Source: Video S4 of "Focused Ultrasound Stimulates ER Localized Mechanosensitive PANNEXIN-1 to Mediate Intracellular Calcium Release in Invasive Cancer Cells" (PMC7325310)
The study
The authors apply low-intensity focused ultrasound to cultured human cells, image intracellular calcium, and use inhibitors, knockdown and transfection to test which channels are involved.

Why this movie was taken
It is one of a set of three on PC-3 cells, an invasive human prostate cancer line, given a scrambled control peptide, the 10Panx1 peptide (an inhibitor of the PANX1 channel) or Xestospongin C (an IP3 receptor inhibitor). By file number this should be the 10Panx1 movie (20 min after application; 200 µM in the matching figure); the frames carry no label to confirm it. Single panel, greyscale: Fluo-4 AM, a calcium dye, brighter when calcium rises. Widefield epifluorescence, 4x, 1 frame per second for 240 s. A 46-MHz transducer (beam about 70 µm wide at its focus) is on from 50 to 200 s; the focus position is not marked. No scale bar or clock.

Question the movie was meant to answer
With the 10Panx1 peptide present, does cell calcium change during ultrasound, and if so when, where and in what pattern?

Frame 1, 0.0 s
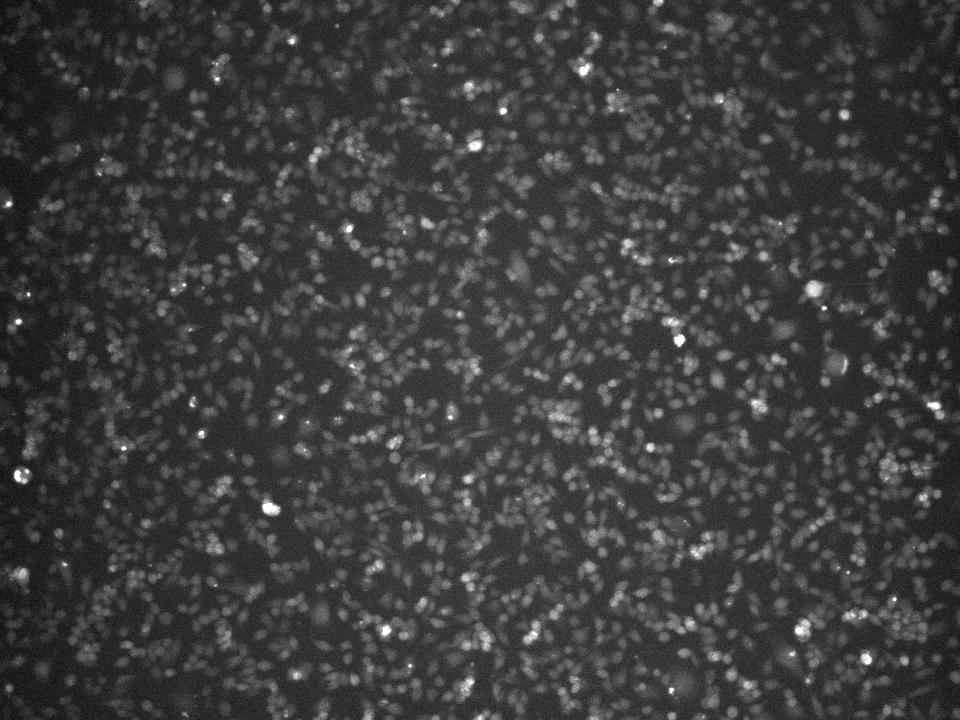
These PC-3 prostate cancer cells hold cytosolic calcium low by pumping it out across the plasma membrane and into the endoplasmic reticulum, and they appear to be at that resting level now. Most show dim, fairly even Fluo-4 signal, with no cluster or front of raised calcium, 50 s before the ultrasound starts. The cells form a dense but incomplete layer of rounded and spindle-shaped cells, many touching in small groups and others separated by gaps. The few very bright, rounded cells and specks are probably dying or heavily dye-loaded cells or debris; Fluo-4 is not ratiometric, so a single frame cannot separate high calcium from more dye.

In other cells, mechanical force can open PANX1, which releases ATP; ATP acting on P2Y receptors generates IP3, and IP3 receptors then release calcium from the ER. Because ATP diffuses, such a signal can cross gaps and spread as a wave beyond the cells first stimulated. PANX1 has also been proposed to leak calcium from the ER. The 10Panx1 peptide, presumably present here, mimics part of PANX1's first extracellular loop. In patch-clamp work, 200 µM only about halved PANX1 activity and suppressed Cx43 hemichannels even more (PMC10380488). If ultrasound signalling needs peptide-sensitive PANX1, the response should therefore be smaller or later, not necessarily absent; a full response would point to another route.

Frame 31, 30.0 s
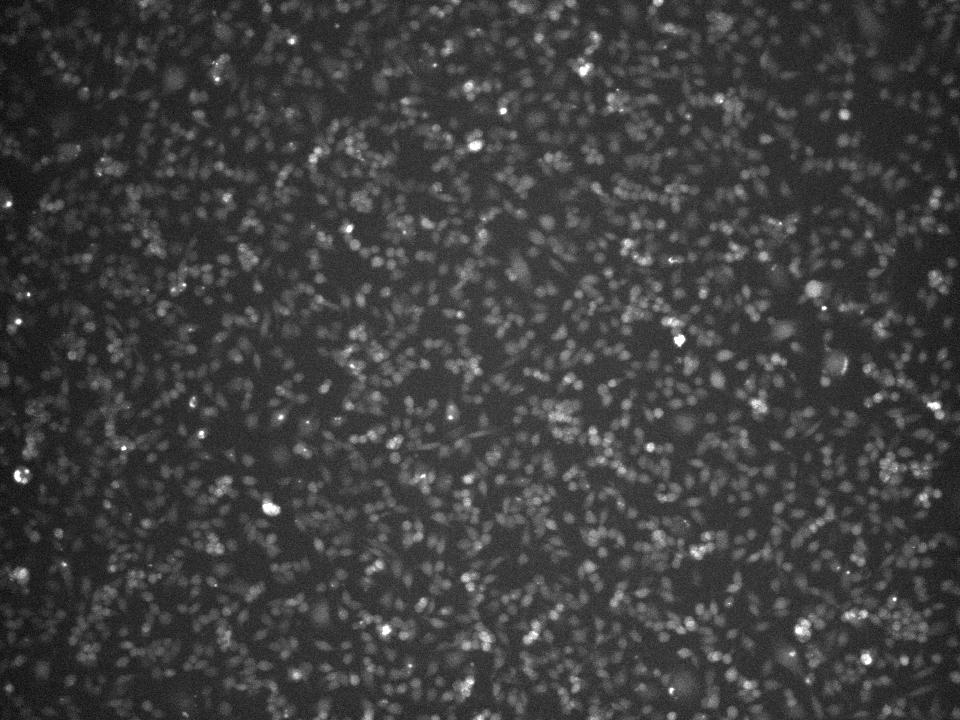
The PC-3 cells stay at resting calcium through these 30 s, before any ultrasound, so in nearly all of them pumps and leaks are in balance. Across the layer, Fluo-4 signal in individual cells holds almost level, with no spreading rise and no group of neighbours brightening together. Spontaneous signalling is therefore rare here, but not absent: one cell in a small cluster in the upper part of the layer, right of the middle, slowly almost doubles its signal by about 25 s and begins to recover, while the cells touching it stay level.

A few cells instead lose signal. One large, rounded, initially bright cell toward the right dims by about a fifth, and a small cell near the right edge falls from clearly bright to resting within about 20 s. They may be clearing calcium after an earlier rise, or losing dye; Fluo-4 alone cannot tell these apart. Their neighbours do not respond, so they are not visibly passing on a signal.

This quiet baseline also shows that the cells, presumably with 10Panx1 present, are not undergoing a widespread calcium rise before stimulation. A clustered or spreading rise after 50 s would therefore stand out.

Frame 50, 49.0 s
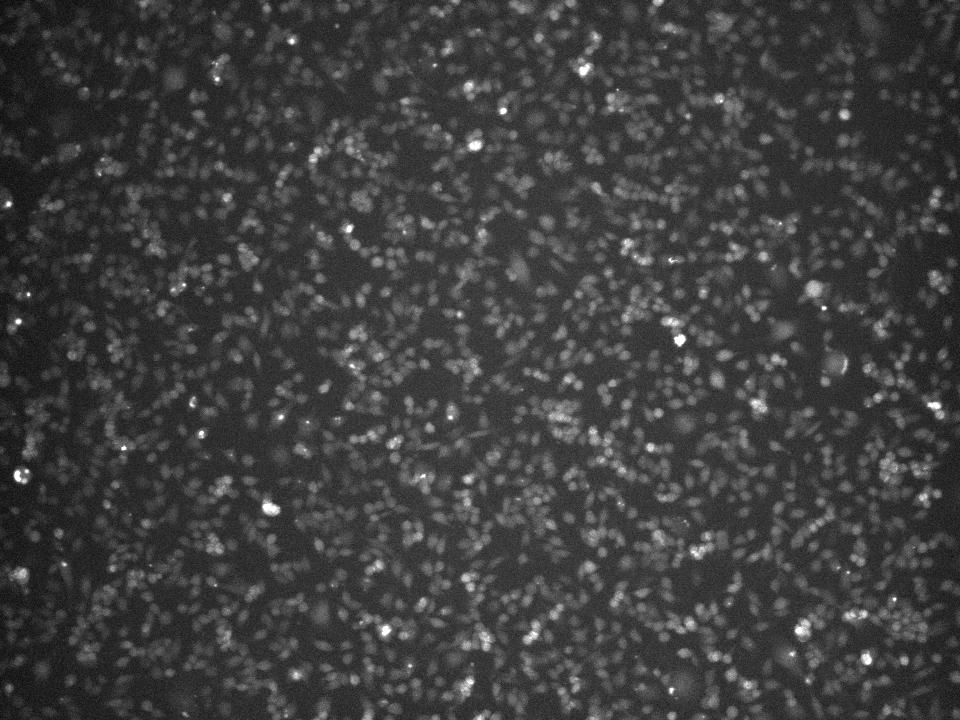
The PC-3 cells as a population remain at resting calcium up to the last second before ultrasound. Nearly all hold the same Fluo-4 signal from 30 to 49 s, and no group of neighbours brightens together or in sequence. Calcium entry and ER leak must therefore still be matched by the pumps.

A very few cells break ranks alone. Two well-separated rounded cells, one a little below the middle and one near the right edge, climb slowly over about 15 s, one nearly doubling its signal, so a little calcium is entering or leaking from stores faster than it is cleared. The cluster cell that rose earlier recovers to baseline. No neighbour follows any of them. The very bright rounded cells mostly stay bright, which fits lasting high calcium or heavy dye load better than brief signalling.

With almost 50 s of quiet, the cells show no spontaneous wave that could be mistaken for a response, and such isolated rises are slow. This says nothing yet about PANX1 block, because resting cells would probably look similar with or without 10Panx1. The test begins when the ultrasound comes on at 50 s.

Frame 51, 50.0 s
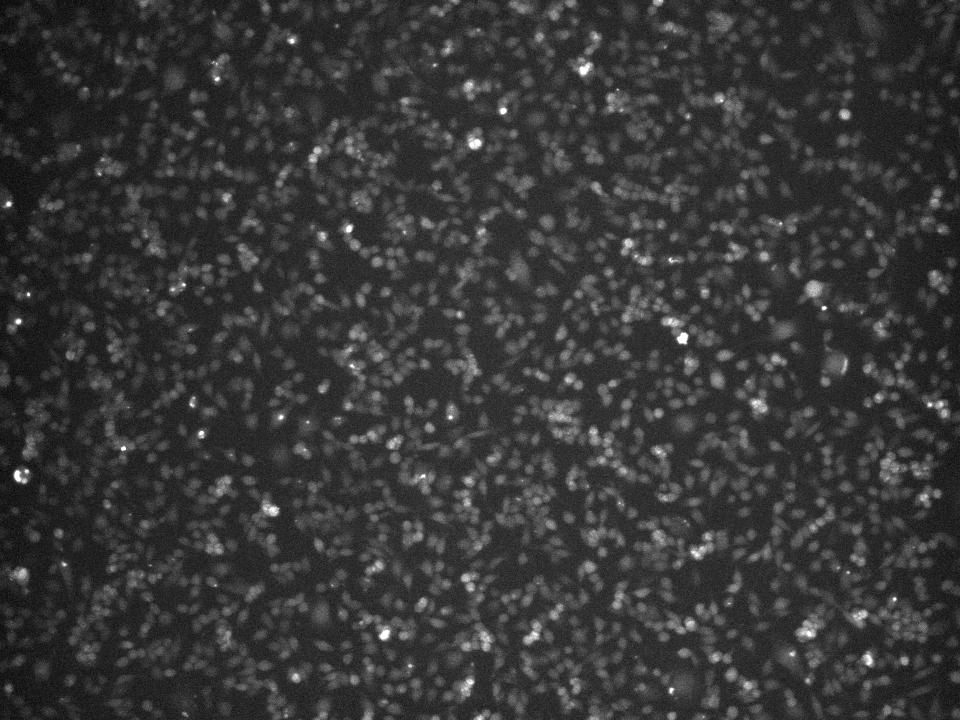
The PC-3 cells show no calcium rise in the first frame of ultrasound. No attached cell or group of neighbours becomes clearly brighter in Fluo-4. The light from the cell-free gaps drops abruptly by about 15% while the cells' own signal above it is unchanged, so the dimming is background and not cells lowering their calcium.

A few dozen bright, rounded cells and clumps change outline or shift within this one second, while the flatter cells around them keep their places. One bright rounded cell right of and below the middle is displaced by about its own diameter as its neighbours stay put. A focus change alone would not do that, so ultrasound force or the flow it drives is probably nudging loosely held cells; similar shifts occur in the same second in companion PC-3 movies. Their brightness changes should not be read as signalling.

This quiet frame does not yet show that 10Panx1 blocks the response. Direct calcium entry could begin within a second, but ATP release, IP3 production and ER release would probably take seconds or longer to become visible.

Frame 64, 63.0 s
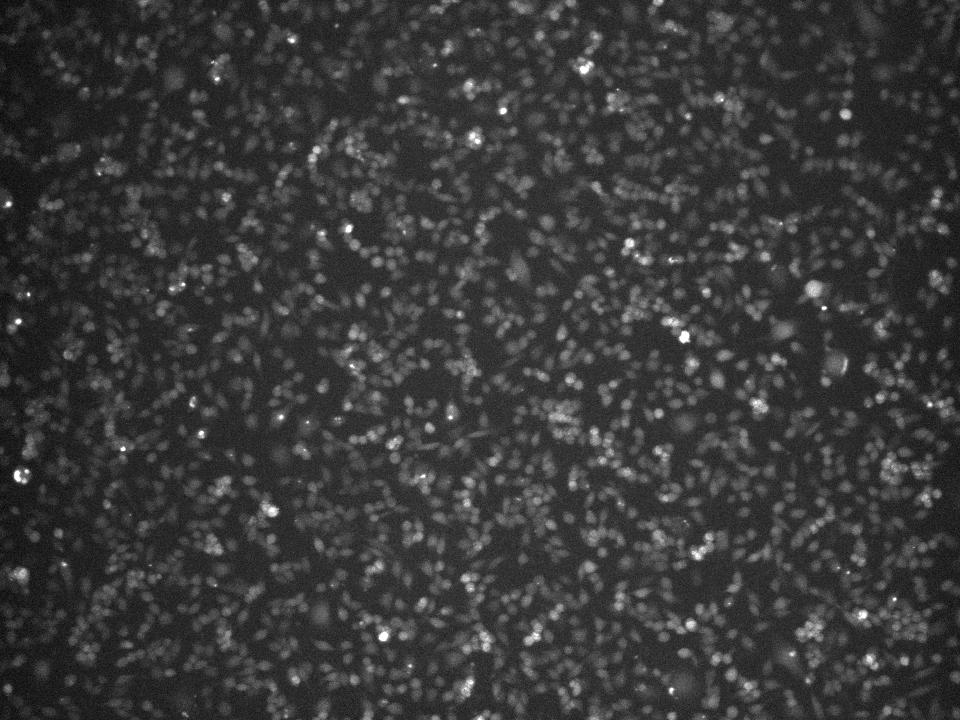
The PC-3 cells stay almost entirely at resting calcium through the first 13 s of ultrasound. Nearly all attached cells hold the same Fluo-4 signal, with no group brightening together and no front crossing the gaps. The exception is a pair of adjacent cells near the upper left corner: one brightens by about 60 s and its neighbour at 61 s, and both then fade. A few cells around the middle also begin to creep upward in the last seconds, so some calcium is starting to leak in or out of stores before any full transient.

A few bright, rounded cells and clumps shift or dim, mostly within the first couple of seconds, then keep their new appearance. That one-time change fits loosely held cells resettling under ultrasound force better than calcium signalling, which would probably rise and then decay.

The quiet is what blocked PANX1 would predict, since little ATP would leave the cells to trigger IP3 production. It could also mean a weakly stimulated focus. In the companion scrambled-peptide movie about 5% of cells had already risen by half at 60 s, against well under 1% here at 63 s, so such quiet is not simply how these cells behave. One dish of each cannot settle the cause.

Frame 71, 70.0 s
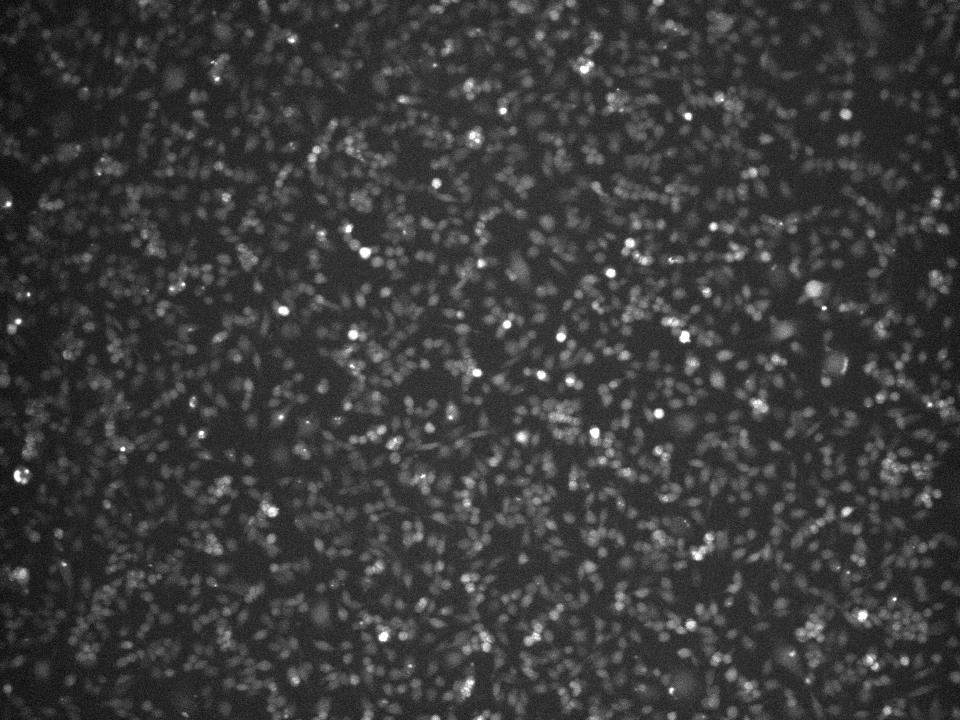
A subset of PC-3 cells now raises calcium strongly, about 15 to 18 s into the ultrasound, so the earlier quiet was at least partly a delay. The first steep Fluo-4 rises come at 65 to 66 s, several cells are intense by 68 s, and by 70 s about 14 have more than doubled and some 35 are up by at least half, with the first responders still high. Many creep upward for several seconds and then climb steeply over 2 to 3 s, while most neighbours stay at rest.

The responders are scattered around the middle of the layer, across far more cell widths than a 70 µm focus should cover. Later ones appear both between and beyond the first, without a clean front. A released messenger such as ATP, carried by acoustic streaming, could reach sensitive cells; force outside the focus is another possibility.

A delay, a slow creep and then a steep rise fit IP3-driven ER release, in which calcium helps open further IP3 receptors, but calcium entry is not excluded. In other dishes of PC-3 cells without the peptide, waves began 5 to 25 s after onset (PMC5545605), so the delay is not unusual in itself. It is, however, about 10 s longer than in the companion scrambled-peptide movie. If 10Panx1 is present, it has not abolished the response.

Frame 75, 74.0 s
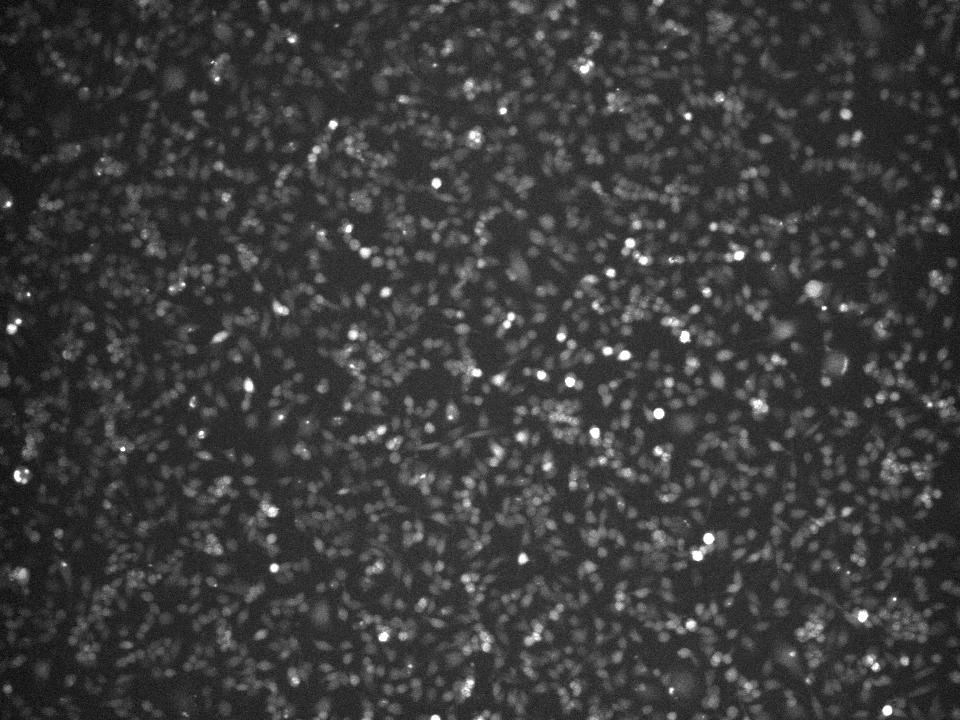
The PC-3 cells are still being recruited much faster than they recover. Over these 4 s about 25 further cells more than double their Fluo-4 signal. They include an adjacent pair in the middle of the layer by 72 s, and isolated cells farther out, below and to the left of the first group, by 73 to 74 s. Nearly all cells that were intense at 70 s are still high; only one of the first, left of the middle group, has clearly begun to decline, losing about a third of its signal.

Strong transients therefore last longer than these 4 s, as expected if IP3 receptors or entry channels stay open for several seconds before pumps regain control. Whether the other cells can recover cannot yet be told.

Recruitment now reaches outward, but sparsely, with resting cells between responders. Judging by cell size, that span is many hundreds of micrometres, probably too far for ATP to diffuse in seconds. In untreated PC-3 cells, ultrasound-evoked waves crossed more than 1 mm at 50 to 100 µm/s, jumped a cell-free gap, and persisted when reflection from the dish was minimised (PMC5545605), which favours streaming or relayed release of a messenger. The sparseness could mean differing sensitivity or partial PANX1 block.

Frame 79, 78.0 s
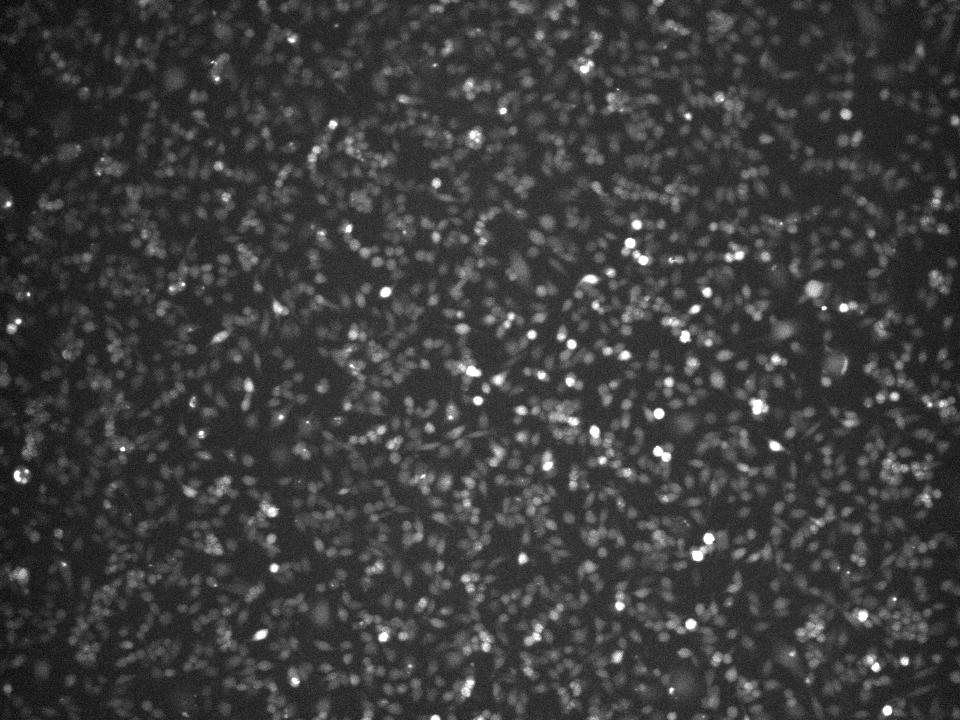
The PC-3 response keeps growing as asynchronous calcium transients: recruitment still outpaces recovery. About 20 more cells at least double their Fluo-4 signal by 78 s, mostly among the first group in the middle of the layer, plus a few isolated cells below it. About ten that were intense at 74 s are now fading, as expected if release stops and pumps take over. Strong transients take roughly 10 s to rise and fall to half height, and some cells stay high longer, so transient length varies.

In at least two places a cell beside an earlier responder follows it: one neighbour rises by 76 s as its partner fades, and another rises by 78 s, about 2 s after its partner. This could be local relay through released ATP or gap junctions, but with so many responders it may be chance or differing delays under a shared stimulus. In untreated PC-3 cells the wave survived when gap junctions had no time to form (PMC5545605), so they are probably not essential. Most touching neighbours stay near rest, and no continuous wave forms. The presumed 10Panx1 treatment therefore leaves a growing but sparse response.

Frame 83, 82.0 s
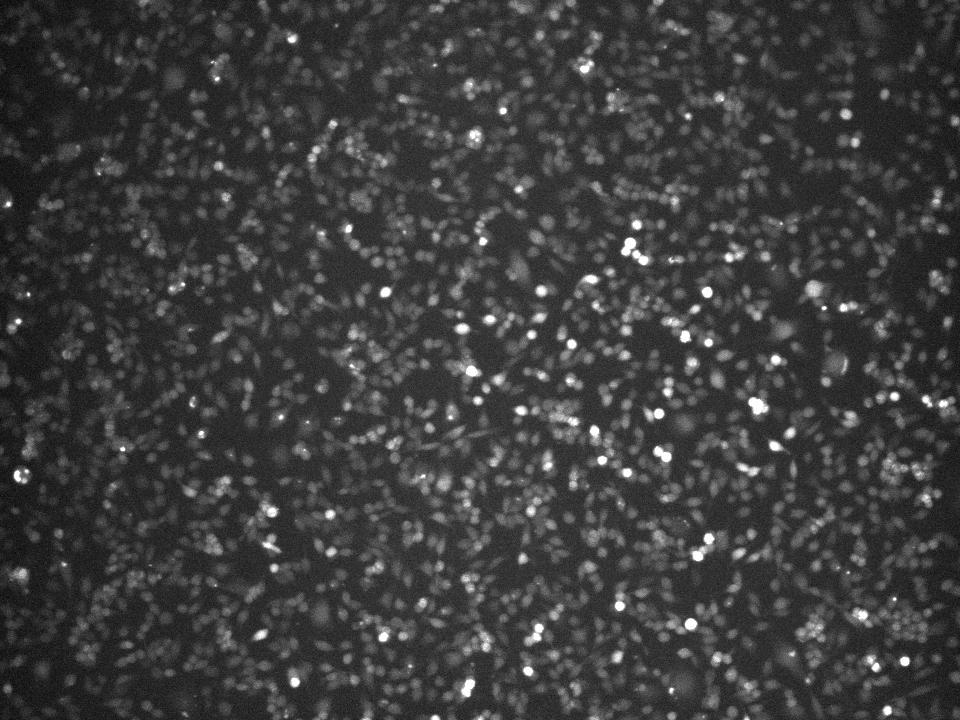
The PC-3 response is still building: about 35 more cells double their calcium signal in these 4 s, while roughly a third as many recover. Most new Fluo-4 rises are at or near the middle group, including separated cells along its left edge that brighten around 80 s and a nearby pair that fires at about the same time. Isolated cells above and below the group join too. Such near-synchronous rises in cells that do not touch favour a shared stimulus, such as diffusing or streaming messenger or direct force, over contact-dependent relay alone.

Local relay remains possible in one short chain, where a cell touching an already bright neighbour rises by 80 s. Both stay high, and most strong responders take about 10 s to fall to half, so release or entry typically continues for several seconds in each cell.

The cells still form no continuous front. Right of the middle more than a third of the cells are now at least a quarter above their resting signal, many only moderately so, against about one in seven in the surrounding layer. The response is thus a dense active zone with a sparse surround. About 30 s into ultrasound, the presumed 10Panx1 treatment has not stopped recruitment.

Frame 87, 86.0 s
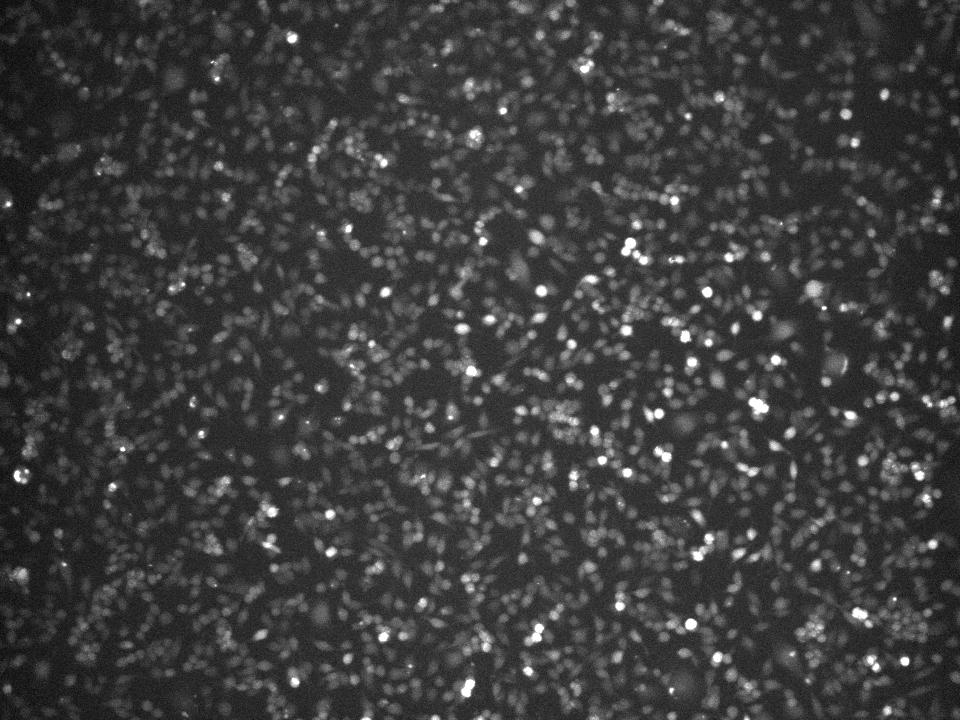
The PC-3 cells are still recruiting faster than they recover, and recruitment now leans outward. About 25 more cells double their Fluo-4 signal by 86 s, and many of the strongest lie beyond the middle group. Several are scattered toward its right-hand side, with single cells above and below it and one far to the left. Meanwhile a smaller number of earlier responders fade as their pumps lower calcium, and a core of cells right of the middle stays bright.

The later, more distant recruits fit a messenger that spreads and thins, or less stimulated cells taking longer to reach threshold. No front links them, so a cell-to-cell wave is not supported. The most distant could be firing spontaneously, though the quiet baseline makes that unlikely for all of them.

Most rises are not abrupt: a typical responder in this phase takes about 4 to 9 s to climb, and only the quickest about 3 s. Many other cells in the core brighten only moderately. These cells may receive weaker drive, producing IP3 or admitting calcium more slowly; partial PANX1 block could contribute, but this movie alone cannot show it.

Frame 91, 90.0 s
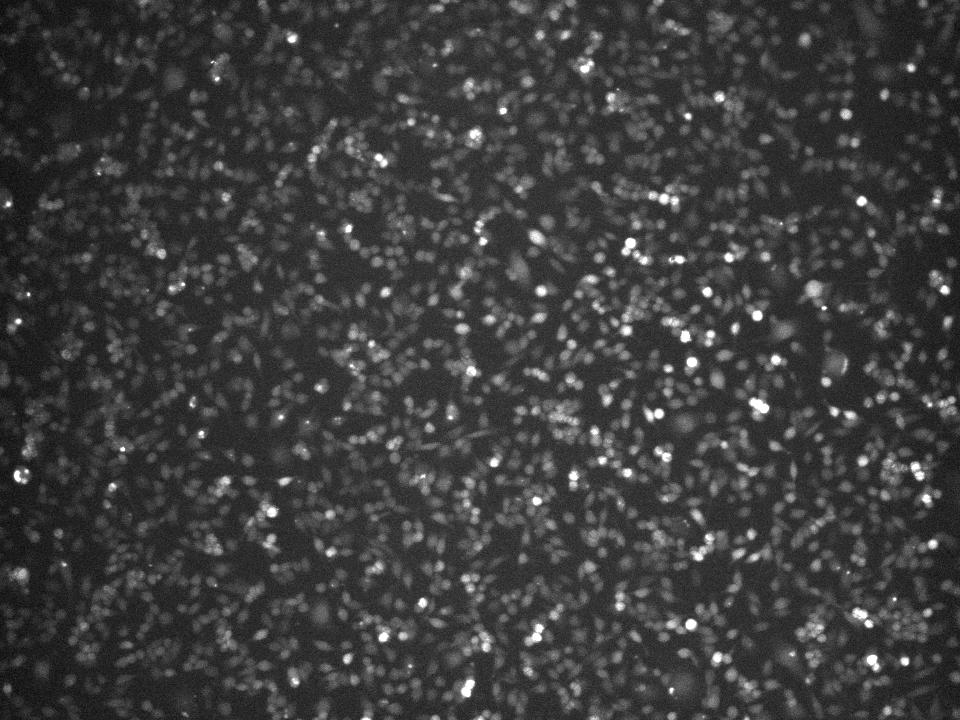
The PC-3 response reaches a plateau about 40 s into the ultrasound: new cells raise calcium about as fast as earlier ones recover. Some 25 to 30 cells double their Fluo-4 signal over these 4 s and slightly fewer fall back, so about 160 cells, or roughly a tenth of the layer, are now up by at least half. Among the very brightest cells recovery already leads, including isolated responders around the middle group and to its left, while a core to the right of the middle stays bright.

Many new responders lie toward the right and upper right, with a few to the left and below, and they fire separately: one near the right edge rises by about 88 s, another farther in by 89 s. No front connects them.

Two neighbours again respond in sequence: one cell rises by 88 s beside an already bright partner, and another by 89 to 90 s as the cell next to it fades. Local relay through released ATP could explain this, as could differing delays. That the very strongest transients are past their peak while weaker ones still accumulate could mean the most sensitive cells have already fired or that the drive per cell is weakening; neither specifically indicates PANX1 block.

